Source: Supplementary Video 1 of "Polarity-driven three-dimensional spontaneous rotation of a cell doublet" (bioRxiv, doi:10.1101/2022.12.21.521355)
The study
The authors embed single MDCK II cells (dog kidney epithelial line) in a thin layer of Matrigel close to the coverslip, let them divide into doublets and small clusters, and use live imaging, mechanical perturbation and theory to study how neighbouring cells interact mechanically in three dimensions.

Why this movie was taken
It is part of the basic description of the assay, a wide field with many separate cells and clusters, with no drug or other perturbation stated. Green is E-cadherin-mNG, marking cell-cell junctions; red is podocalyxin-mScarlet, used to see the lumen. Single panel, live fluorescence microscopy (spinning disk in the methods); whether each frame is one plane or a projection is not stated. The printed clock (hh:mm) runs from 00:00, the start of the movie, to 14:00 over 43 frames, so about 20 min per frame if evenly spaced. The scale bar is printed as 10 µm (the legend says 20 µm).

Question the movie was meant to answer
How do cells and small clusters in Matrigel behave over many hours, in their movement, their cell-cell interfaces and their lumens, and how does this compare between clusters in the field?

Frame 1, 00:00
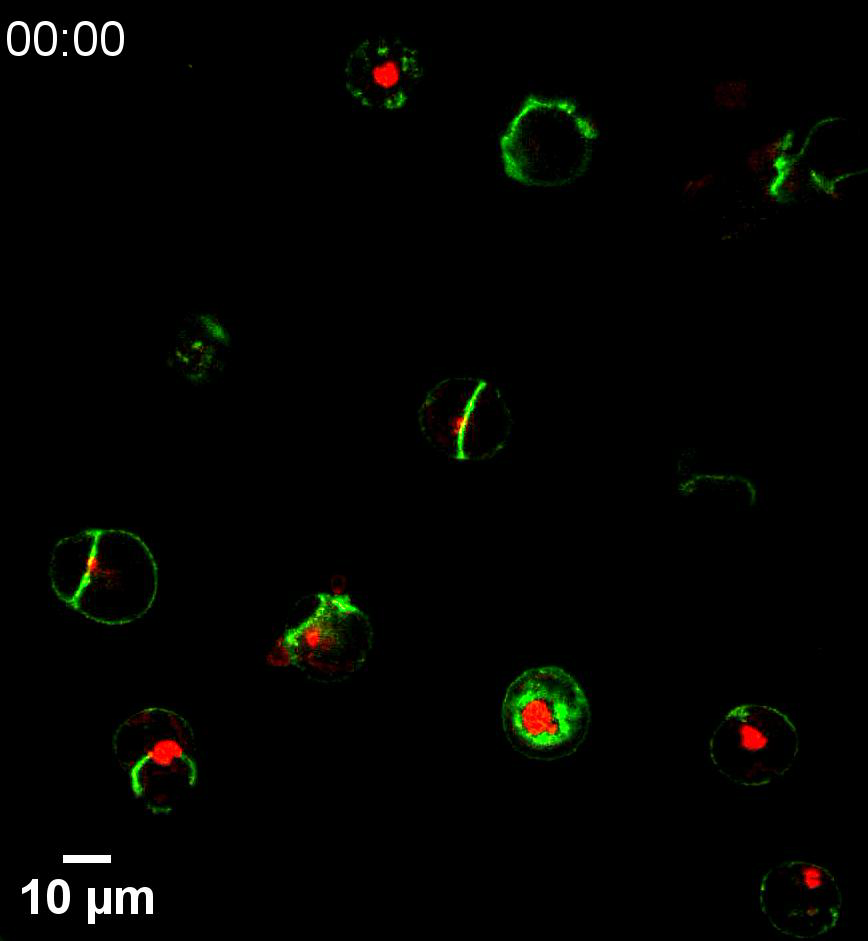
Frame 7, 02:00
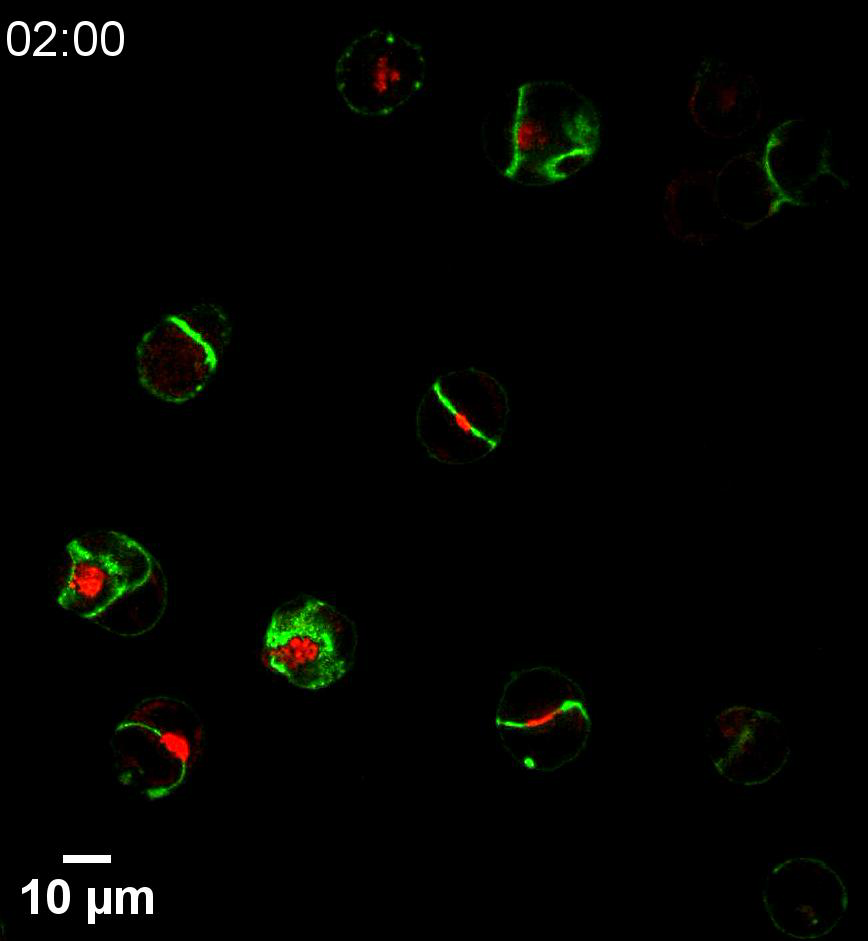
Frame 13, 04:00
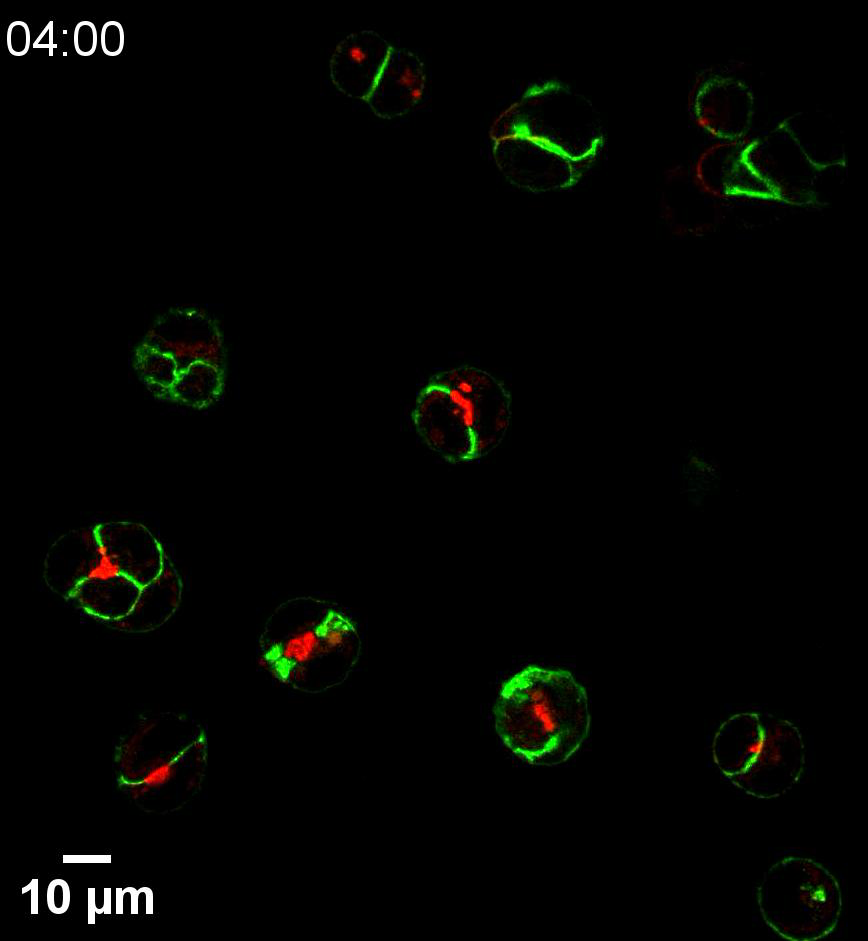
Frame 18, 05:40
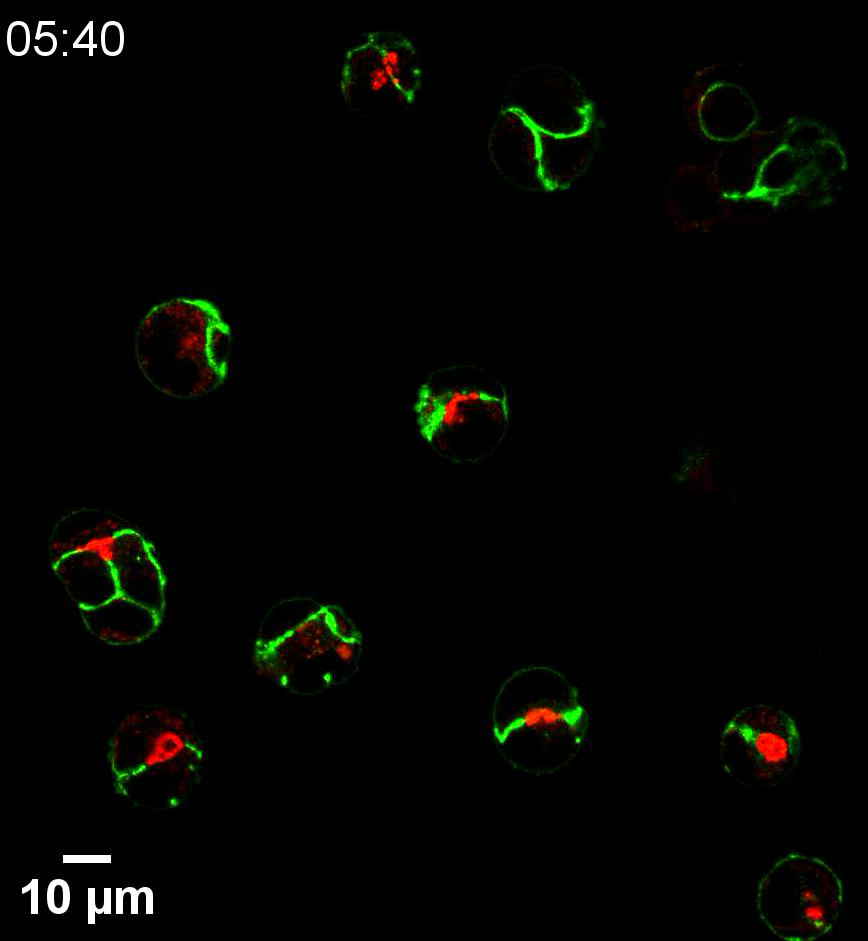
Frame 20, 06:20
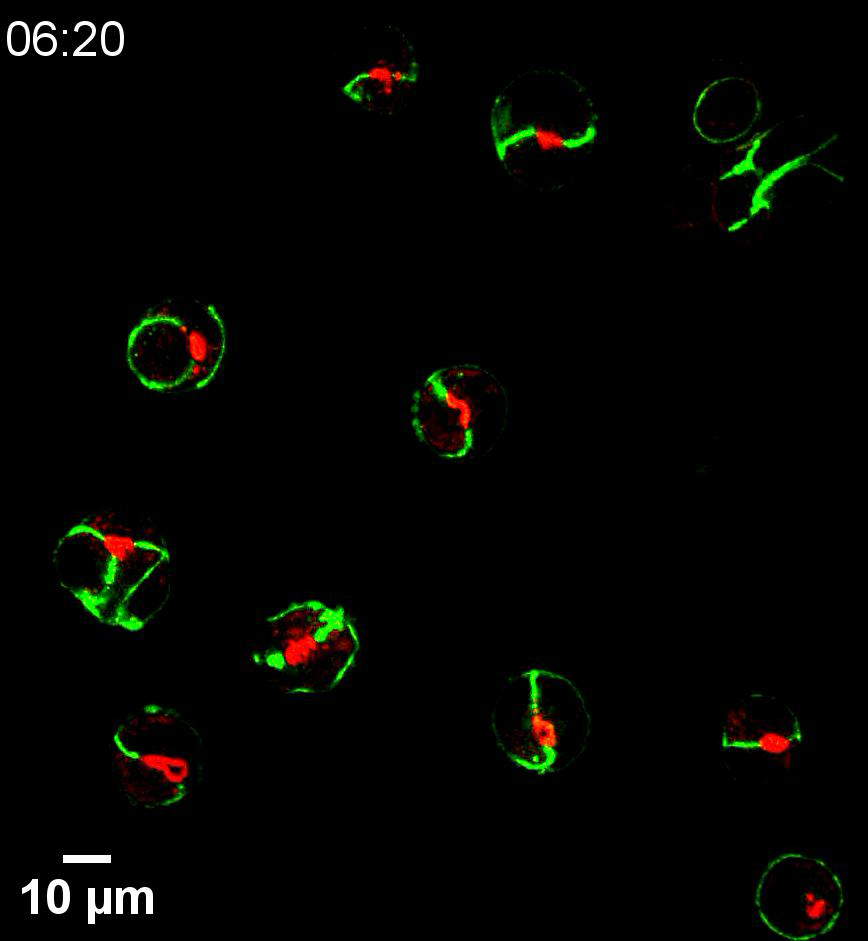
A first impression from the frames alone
One cluster may spin for hours about a fixed axis in the image plane, with an E-cadherin-rich crown at one pole of that axis. My notes called this cluster 'rolling' without an axis. When its main contact is edge-on, the contact nearly always runs along the same diagonal (00:20-01:20, 02:20-02:40, 03:20-04:20, 05:00-05:20, 06:00, 07:00, 07:40, 08:40-09:00, 10:00). Broad face-on or grazing views come in between (00:00, 02:00, 03:00, 09:40). In-plane rotation would sweep that line round; spin about an axis along the line would not. From about 06:20 to 11:40 a tuft of knobby E-cadherin-bearing protrusions stays at the same end of the diagonal and the cluster is elongated along it. The tuft disappears as the cluster rounds by about 12:20. Inference: the tuft marks a pole of rotation, where folded contact membrane or E-cadherin collects because the surface moves least. If poles gather junction material, in-plane sections of other doublets would miss it, because their poles lie above and below the section. A non-spinning cluster that rocks or is pinned at one end is the main alternative.

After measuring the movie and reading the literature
One cell cluster holds its contact direction
In one of seven measurable kidney-cell clusters the cell-cell contact stays on one diagonal for about eight hours, and a clump of junction protein later builds up at one end of it, but the movie cannot show that the cluster completes turns or that the clump marks a pole of rotation.

Three tests the idea needs could not be run on this movie: 3D tracking of the axis, proof of complete turns, and a test of attachment. What follows is about one cluster.

Its main E-cadherin contact lies on one diagonal, 33 degrees on average. In frames 1-24, about eight hours, 19 of 24 frames could be measured and all 19 lie within 20 degrees of it. After that only 4 of 12 frames to frame 36 can be measured, and one points elsewhere, so the longer claim is not secured. Over ten-hour windows this is 1 of 7 measurable clusters with a concentration above 0.5; the other six reach 0.15-0.45. Over five hours, however, two others reach 0.87-0.89 from seven frames each, so a held direction for a few hours is not unusual.

Broad grazing views alternate with edge-on ones. A roll about an axis along the diagonal fits, and the paper states that all clusters rotate. But no periodicity test separates rolling from rocking (p=0.05 to 0.40), and frames 2-6 barely move.

The tuft is real: 473 bright rim pixels at the upper-right end against 100 at the other in frames 20-33, falling sharply from frame 34. It is not unique as a one-sided signal: the lower-left doublet scores the same (0.46 against 0.45) while its contact direction sweeps in the image. Before frame 20 the two ends here are equal, as expected simply from cutting the contact edge at both ends of an axis. A pole should also load both ends. These points weaken the pole idea without refuting it, since no 3D axis is known.

While the tuft is strong, the tuft-side edge retreats about 7 micrometres along the axis, and podocalyxin-positive bodies lie near both ends. A trailing or held end is therefore a plain alternative. It too has evidence against it: the tuft falls before the drift reverses, and the static body is well clear of the cluster by frame 24. The final rounding is seen by eye but not in the eccentricity, which includes an attached body.

The nearest opened paper is the source. It reports drifting axes and a long axis within the rotation plane; this cluster seems to depart from both. Fig. 1b shows it with its tuft, uncommented. The Supplementary Information PDF was not opened. None of four other movies shows a similar crown, but none is a fair test. Fast z-stacks with beads in the gel would decide.

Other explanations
1. Tuft marks a rotation pole (first reader), about 15%. For: both ends carry stationary, similar signal in frames 7-19 (179 v 176). Against: a section containing the axis cuts the contact edge there anyway; the late tuft is one-sided (473 v 100); the lower-left doublet has an equally one-sided rim signal (0.46) with a bulky knot while its contact sweeps 140-108-79-49 deg in frames 27-30. Its 3D axis is unknown, so this weakens but does not refute the idea.
2. Rocking or pinned, no full turns, about 30%. For: p 0.05-0.40 in all periodicity tests; still in frames 2-6. Against: universal rotation in the source paper; view changes strongly every few frames.
3. Third cell or dying fragment forming the tuft, about 20%. For: several contacts in frames 25 and 32-36, red bodies at the ends. Against: one simple contact again in frames 39-40; no division seen.
4. Artefact, about 5%: saturated pixels are few against the outline area, other tracked clusters move at most about 30 px; but the inertia axis is biased by the tuft itself in late frames.

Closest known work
Nearest known and opened: the source preprint 10.1101/2022.12.21.521355. Same: rotation, uneven E-cadherin on contacts, interface protrusions, drifting axes. Left as new: one cluster with a steady projected direction for about 8 h and a transient one-ended tuft; its link to a pole is untested.
PMC3972096 (opened, passages on rotation and axis): mentions rotation in acinar formation; nothing on poles.
PMC9803321 and PMC9943890 (search openings only): doublet model; flat T84 colony rotation; no pole result in what was shown.
Eight searches found no paper on E-cadherin at spin poles, but many hits were irrelevant and the published version of the source was not found, so absence is weak.

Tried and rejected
Grazing-view spacing as proof of spin: 2-3 frames is what noise gives; p=0.22. Side asymmetry as proof of full turns: best of three p=0.05, uncorrected. First SV2 values of 0.94-0.98 were contamination by scale bar and neighbour; after masking 0.21 and 0.10. Left-cluster tracking failed, not used. My earlier statements that other clusters show no comparable one-sided signal, and that the tuft fades as drift reverses, were wrong against checks and are withdrawn.

